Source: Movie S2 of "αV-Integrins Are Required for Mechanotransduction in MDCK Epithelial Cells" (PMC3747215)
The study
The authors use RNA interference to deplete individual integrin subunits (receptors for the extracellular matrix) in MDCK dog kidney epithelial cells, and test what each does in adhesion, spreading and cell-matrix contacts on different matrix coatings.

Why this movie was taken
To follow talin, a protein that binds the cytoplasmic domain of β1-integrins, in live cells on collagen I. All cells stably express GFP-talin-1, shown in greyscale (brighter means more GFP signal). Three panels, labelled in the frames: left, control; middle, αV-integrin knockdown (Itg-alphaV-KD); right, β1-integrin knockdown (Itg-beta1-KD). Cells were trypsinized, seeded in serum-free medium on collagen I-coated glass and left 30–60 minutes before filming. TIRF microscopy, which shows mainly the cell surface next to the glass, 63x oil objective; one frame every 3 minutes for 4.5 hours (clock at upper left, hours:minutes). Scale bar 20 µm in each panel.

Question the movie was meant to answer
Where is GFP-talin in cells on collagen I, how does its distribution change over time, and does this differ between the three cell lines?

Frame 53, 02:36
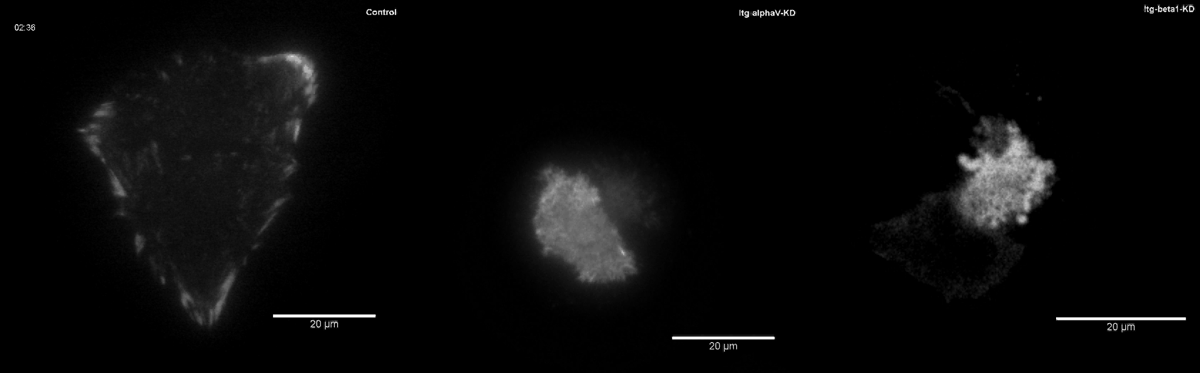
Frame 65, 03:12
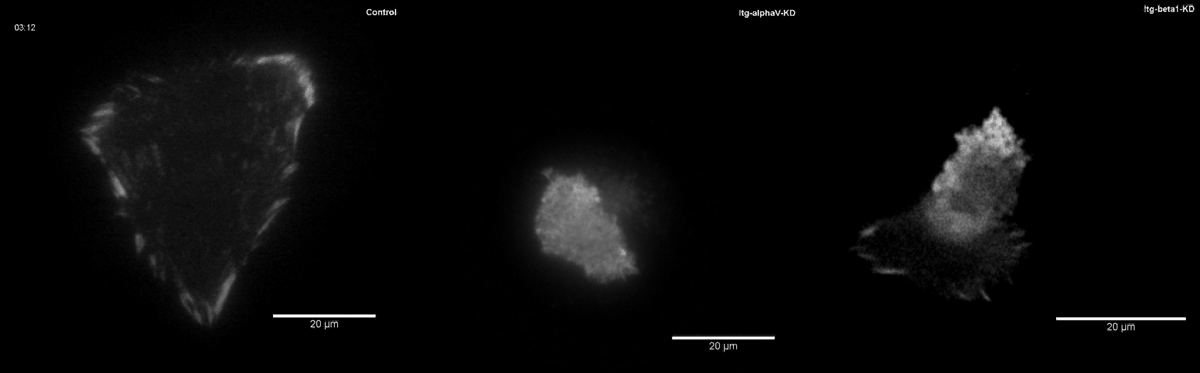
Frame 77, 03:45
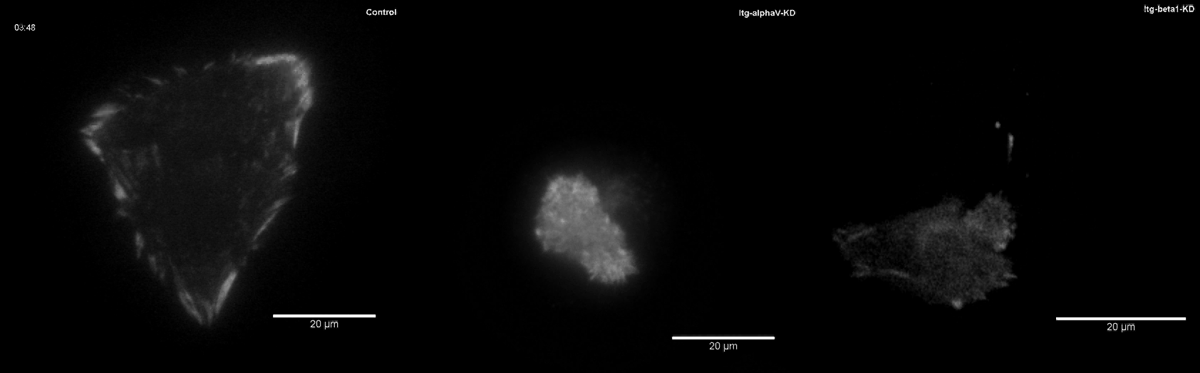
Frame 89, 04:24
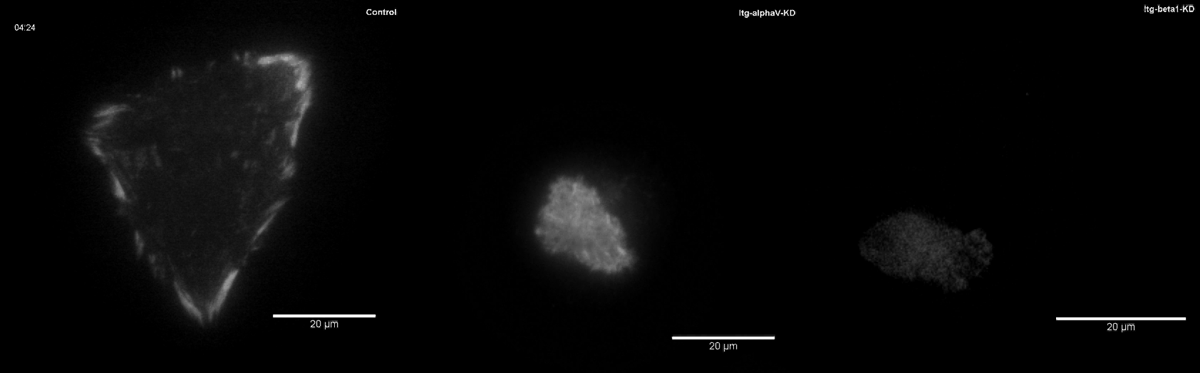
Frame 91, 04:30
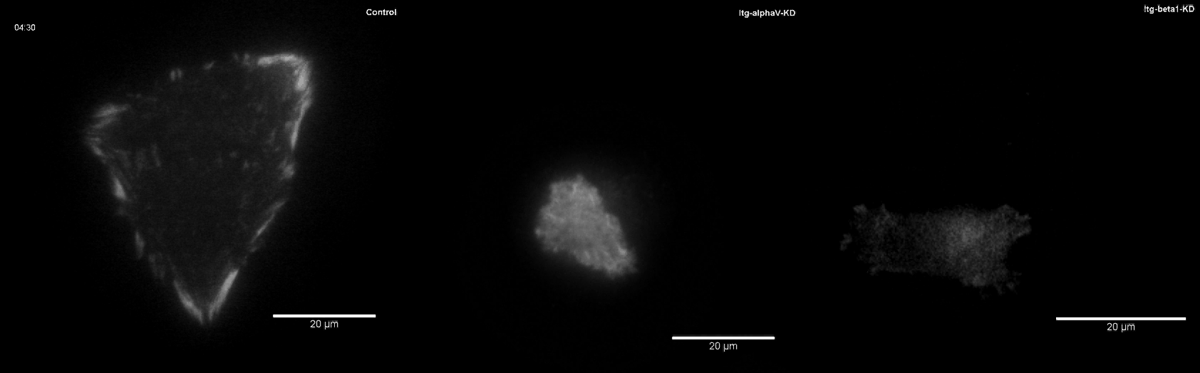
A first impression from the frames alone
A strand pinned at its outer end grows and brightens after the cell's footprint has disappeared. Seen: when the bright footprint disappears, a thin strand and a dot remain. The outer end stays at nearly the same place while the strand lengthens toward the dim cell and brightens (frames 77–80). It thickens and beads (frame 83), is isolated (frame 85) and is reduced to traces by frame 88. Established: passive retraction fibres usually thin, break or persist; they do not normally gain fluorescence. Inference: the lifted cell may keep one lasting anchor, with cytoplasm flowing back along the tether or the tether settling onto the glass. Alternatively, a cytoplasmic fragment may respread by itself before detaching. This would be the most durable attachment of a cell that otherwise loses ground, even though no talin streak was visible there beforehand.

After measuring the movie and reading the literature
Leftover cell strand brightens, then lets go
When one poorly attached kidney cell lost most of its grip, one thin strand stayed pinned to the glass and its signal grew about tenfold, it was then seen joined to the returning cell, separated when the cell moved away, and came loose within minutes.

The strand is real, but it is one strand in one cell. As the brightest β1-knockdown cell withdraws, two bright-tipped fibres are left at its outer end in frame 76. One breaks, persists as a dot and fades. The other stays pinned, its tip within about a quarter of a micrometre through frame 83. Over those 18 minutes its integrated GFP rises about tenfold, its area nearly sevenfold, and its width from 0.6 to about 1-2 µm. The fading dot and a fixed speck exclude exposure change and drift.

The cause cannot be settled here: there is no membrane marker, z-stack or photobleaching. Two processes fit. In frames 77-79 the signal grows 4.5-fold while the cell's lobe is still retreating, and the gain increases steadily inward from the fixed tip, 2.8-fold to 11-fold. That is what a tether swinging down onto the glass would give, although doubling of width near the tip suggests more than settling. From frame 79 the lobe returns about 6.6 µm toward the anchor. The gap is still dark in frames 80-81, but the two are joined in frames 82-84, when the strand broadens into lobes. This fits respreading along the cell's own retraction fibre with some inflow of cytoplasm. I put a material contribution from the cell at about even odds.

In frame 85 the body jumps away, leaving an apparently isolated piece. It gains 31% in frame 86 without any visible supply, loses its anchor in frame 87 and is nearly gone by frame 88.

Parts of the original reading do not stand. A bright tip was visible before the footprint vanished. Nothing shows this was the cell's most durable attachment; it held about 30 minutes and failed. Retraction fibres are known to gain material, since migrasome studies describe swellings growing on their tips. Nearest is the report that cells respread over their own connected fibres, adding paxillin to an existing αVβ5 scaffold.

The source paper does not mention the event; its short-lived foci and poor adhesion in these cells fit it. No isolated growing strand was found in the two other movies, one of which was barely informative. The vinculin movie shows only a tail that holds by its tip and is drawn in, and earlier fibres in this movie faded. It is a clear single example of a known kind of behaviour, seen where β1-integrin is depleted; whether the anchor is αV-based or residual β1 is untested.

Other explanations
1. Tether settling or tilting down into the TIRF field: about 0.35 as the main cause, and probably dominant in frames 77-79. For: log gain rises steadily with distance from the fixed tip (2.8x to 11x), implying an angle change of a few degrees if the evanescent depth is 100-200 nm (assumed). Against: about 2-3x gain and doubled width near the pinned tip; lobes to about 2 µm wide. The reader's refutation test (constant integrated GFP) is not met, but a TIRF integral cannot separate mass from height.
2. Separate fragment respreading by itself: about 0.1 for 77-84 (joining in 82-84 argues against, the dark gap in 80-81 argues for). Possible in 85-86, when the piece extends about 0.8 µm and gains 31%.
3. Migrasome-type swelling: about 0.04. It reached 15 µm² in 18 min, was irregular and gone by 33 min; published ones are 0.5-3 µm, take hours and last about 200 min.
4. Gain, drift, saturation or splice artefact: under 0.01.
5. Growth of a talin focal adhesion: under 0.05; no discrete plaque resolved.
'Most durable attachment': not shown; it held about 30 min (76-86), then failed.

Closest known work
PMC10920918 (opened, passages) is nearest. Migratory cells respread over a retraction fibre still connected to the body, and paxillin is deposited on its pre-existing αVβ5 scaffold. Same: a fixed fibre is revisited by its own cell. Differs: C2C12 cells, paxillin, scaffold integrin identified, no β1 depletion; the passages read do not describe a later separation. Left as new: only this one instance in a β1-depleted MDCK cell with GFP-talin, and the brief rise after separation.
PMC7614879 (opened, passages): daughter cells respread along retraction fibres and contractility can sever them; mitotic.
PMC10165398 (opened, passages): interphase cells losing adhesion leave retraction fibres; tips slip with Accutase, whereas this one held.
PMC5674152 (opened in full) and PMC11473597 (opened, passages): swellings grow on anchored retraction-fibre tips, against the reader's premise that fibres do not gain fluorescence; size, speed and lifetime differ.
PMC7842913 (opened, passages): fragmentation when the rear fails to detach; caused by excess contractility.

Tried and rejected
Gain, bleaching or exposure change: rejected (the adjacent dot fades as the strand grows). Drift or splice at 84-85: rejected (fixed speck, no duplicates). Saturation: rejected. Tilt test from the call-21 bins: came out compatible with settling, so the inflow probability was lowered from 0.65 to 0.5. Isolated-object search: finds the strand from frame 77 but also many peripheral adhesions, and the printout was cut off at frame 85; S3 β1-KD gave adhesions only, S2 αV-KD nothing; the S3 αV-KD entries printed were scale-bar pixels. First script failed on the scale bar. Searches for refilling, pearling and shed fragments gave no exact match.

